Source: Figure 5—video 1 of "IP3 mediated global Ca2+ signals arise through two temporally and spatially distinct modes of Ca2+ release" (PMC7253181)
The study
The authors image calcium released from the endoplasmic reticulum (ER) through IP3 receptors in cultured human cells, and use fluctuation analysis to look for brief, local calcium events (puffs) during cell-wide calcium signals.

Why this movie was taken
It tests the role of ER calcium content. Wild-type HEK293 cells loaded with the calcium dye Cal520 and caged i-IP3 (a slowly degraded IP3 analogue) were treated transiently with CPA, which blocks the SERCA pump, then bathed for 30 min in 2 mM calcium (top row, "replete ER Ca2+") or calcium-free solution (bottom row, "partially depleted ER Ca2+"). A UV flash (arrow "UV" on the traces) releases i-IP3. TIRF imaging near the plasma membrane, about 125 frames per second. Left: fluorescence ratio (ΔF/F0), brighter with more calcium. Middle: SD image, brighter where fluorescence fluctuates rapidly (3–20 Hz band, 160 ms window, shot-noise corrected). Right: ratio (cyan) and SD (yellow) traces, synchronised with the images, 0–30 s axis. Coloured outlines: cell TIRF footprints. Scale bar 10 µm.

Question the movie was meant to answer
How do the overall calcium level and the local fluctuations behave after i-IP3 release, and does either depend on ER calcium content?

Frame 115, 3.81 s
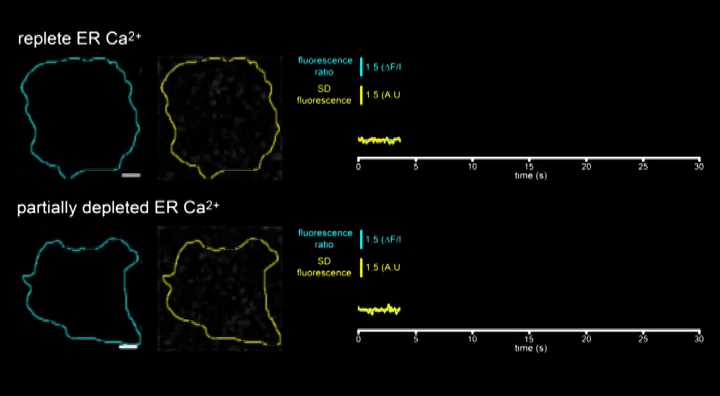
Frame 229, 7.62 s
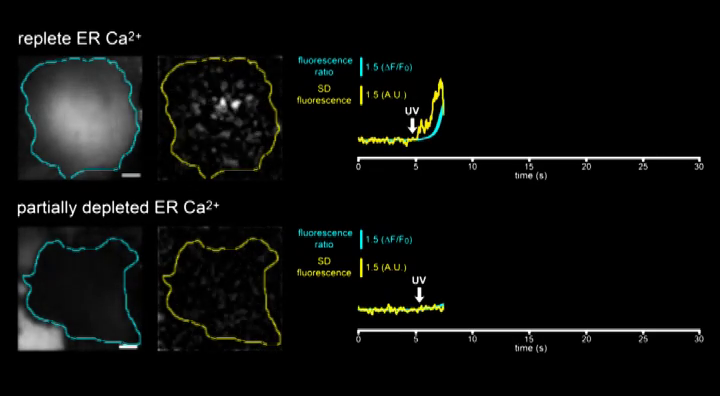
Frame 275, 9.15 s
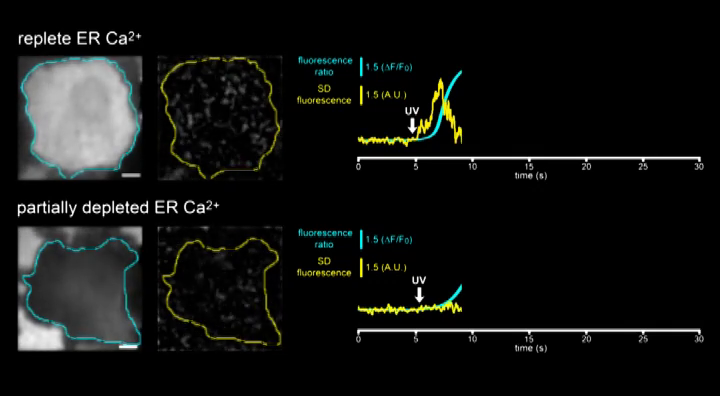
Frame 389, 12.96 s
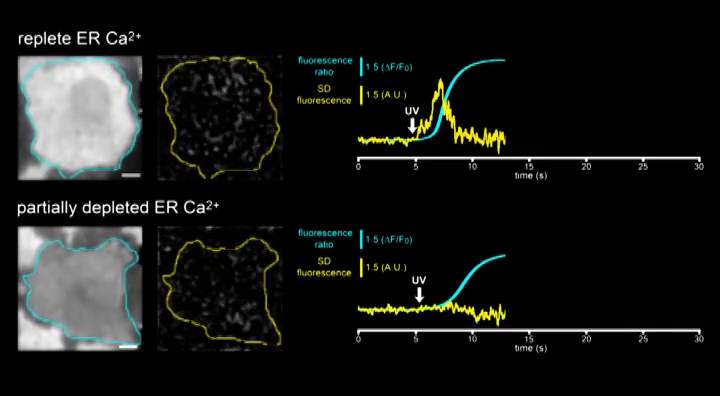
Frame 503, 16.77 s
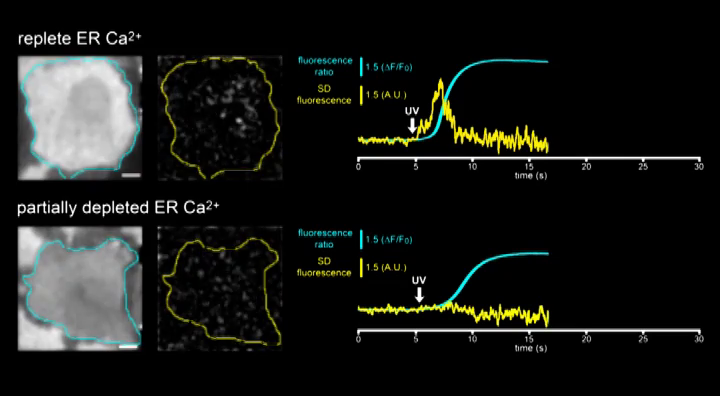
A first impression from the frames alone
A large cell-wide rise occurs with almost no puff burst when the store is low. Seen: the depleted cell reaches about 4.5 ΔF/F0 by a smooth curve while SD barely leaves noise, including at ratios where the replete cell flickered most strongly. Inference: puffs are not required to build a global signal, and they may need a well-filled ER because each open channel must pass enough calcium to recruit its neighbours. The missing burst at modest ratio argues against dye saturation or high cytosolic calcium as the only cause. There is one outlined cell per condition and store content was not measured.

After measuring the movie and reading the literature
Low calcium store: big rise, few local puffs
In the one cell filmed with a partly emptied calcium store, a large cell-wide calcium rise came with almost none of the brief local calcium bursts seen in the one refilled cell; this is the result the paper made the movie to show.

The causal test is missing: ER calcium was not measured in anything I read, and single puffs cannot be sized in this movie. What can be checked is whether the cell-wide rise occurred without the burst, and it did, in the one depleted cell shown.

That cell climbed smoothly to ΔF/F0 4.4, while its fluctuation trace never exceeded 0.27 A.U. before the peak; the one replete cell reached 6.2 with a burst of 4.4 A.U.. The contrast holds at the same cytosolic calcium: between 1 and 2 ΔF/F0, fluctuation averaged 4.2 in the replete cell and about zero in the depleted one. The images agree. The brightest spot in the SD panel reached about 245 grey levels in the replete cell and at most 95 during the depleted cell's rise. A few weak spots survive, so 'almost no burst' is right and 'no puffs' would be too strong.

The main confound is speed: the depleted cell rose over four times more slowly than its partner, and slower signals carry smaller bursts. One normally filled cell in another movie of the paper rose more slowly still (steepest slope 1.06 against 1.42 ΔF/F0 per second), reached the same peak, and kept fluctuating at about 1.0-1.9 A.U.. This example goes against the first reader's second refutation condition; dose was not matched. Saturation, high cytosolic calcium and lack of external calcium are poor explanations. The SD trace drifts below baseline at high brightness by about 0.6 A.U., too little to hide the burst.

The interpretation is partly supported. That a large global signal can form with little detectable puff activity when stores are low fits this pair and five of six cells in Figure 5F. The sixth had more fluctuation than any replete cell, and in the carbachol series the global response shrank as well. That the cause is too little calcium per open channel to recruit neighbours is untested; smaller puffs below detection, or luminal control of the receptor, would look the same. Another paper found that luminal calcium inhibits these receptors, which would push the opposite way.

None of this is new. The movie's legend announces it, Figure 5C,D plot these same two cells, the rest of Figure 5 gives replicates, statistics and a second depletion method, and Figure 8 quantifies the two release modes. It is a correct reading of the paper's central result, so it scores low for interest.

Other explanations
1. The slower rise, or a weaker effective i-IP3 dose, removes the burst. For: the depleted cell is over 4 times slower in peak slope than its partner, and slower signals do have smaller bursts. Against: a still slower, normally filled cell (n=1) reaching the same peak holds SD near 1.0-1.9 A.U., and pooled slow cells (n=9) peak near 2.5 A.U.. Matched dose was not measured. About 7% as the sole cause; it probably enlarges the contrast.
2. Puffs persist but are smaller, below detection, because the driving force is lower. For: weak hot spots at frames 241-247. Against: nothing decisive. About 35% as a contributor; it overlaps with the main explanation.
3. Dye saturation or high cytosolic calcium. Against: the burst is missing already at 0.5-2 ΔF/F0; the dye maximum is about 19 ΔF/F0; a low-affinity dye gives the same normal SD burst. Under 3%.
4. Lower resting brightness, since SD is in camera units. F0 is not shown, so this cannot be excluded for this pair. Scale-free hot-spot contrast (maximum / 90th percentile) rises from 3.4 to 4.5 (up to 9.5) in the replete cell and stays at 3.2 in the depleted cell, with a single-frame maximum of 5.8. About 4%.
5. Shot-noise overcorrection hides the burst. The mean offset is about 0.6 A.U. against 4. Under 3%.
6. Absence of external calcium itself. Against: checks. Under 3%.

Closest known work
Nearest: PMC7253181 (the source, opened): the same two cells, the same observation and the same main conclusion, with more cells and two depletion methods. Nothing is left as new in the observation. The only addition by the reader is the 'too little flux to recruit neighbours' step, which I did not find in the passages read and which is untested.
PMC7259957 (opened): luminal calcium acting through annexin A1 inhibits IP3 receptors; knockdown gives more and larger puffs. On this, lowering ER calcium should relieve inhibition, the opposite direction, although it notes that flux falls as ER calcium drops.
PMC8302619 (opened): all IP3-evoked signals, local or global, need KRAP; its loss abolishes both. This does not sit easily with a separate unlicensed receptor pool for diffuse release (inference). It cites the source as a challenge to the building-block view; I saw no store-depletion test in the passages read.
PMC9971896 (opened): IP3 dissociation contributes to ending puffs; it calls the luminal evidence conflicting.
PMC8578705 (abstract only): quantal release by rapidly inactivating receptors.

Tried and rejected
Neighbouring cells as extra depleted cells: they brighten without a burst (hot-spot maxima 29-72), but partial neighbours in the replete field lack one too (28-71), so the test does not discriminate. Raw SD-panel mean: it rises with brightness in both cells even on the plateau, probably because the displayed panel is clipped at zero (inference), so it is not used as evidence of puffs. Two automatic outline masks failed and were replaced by hand-drawn polygons. The first trace extraction had a wrong cyan baseline and was redone in a check. Intermediate and fast cells in a check had contaminated baselines; only the slow cell is used.

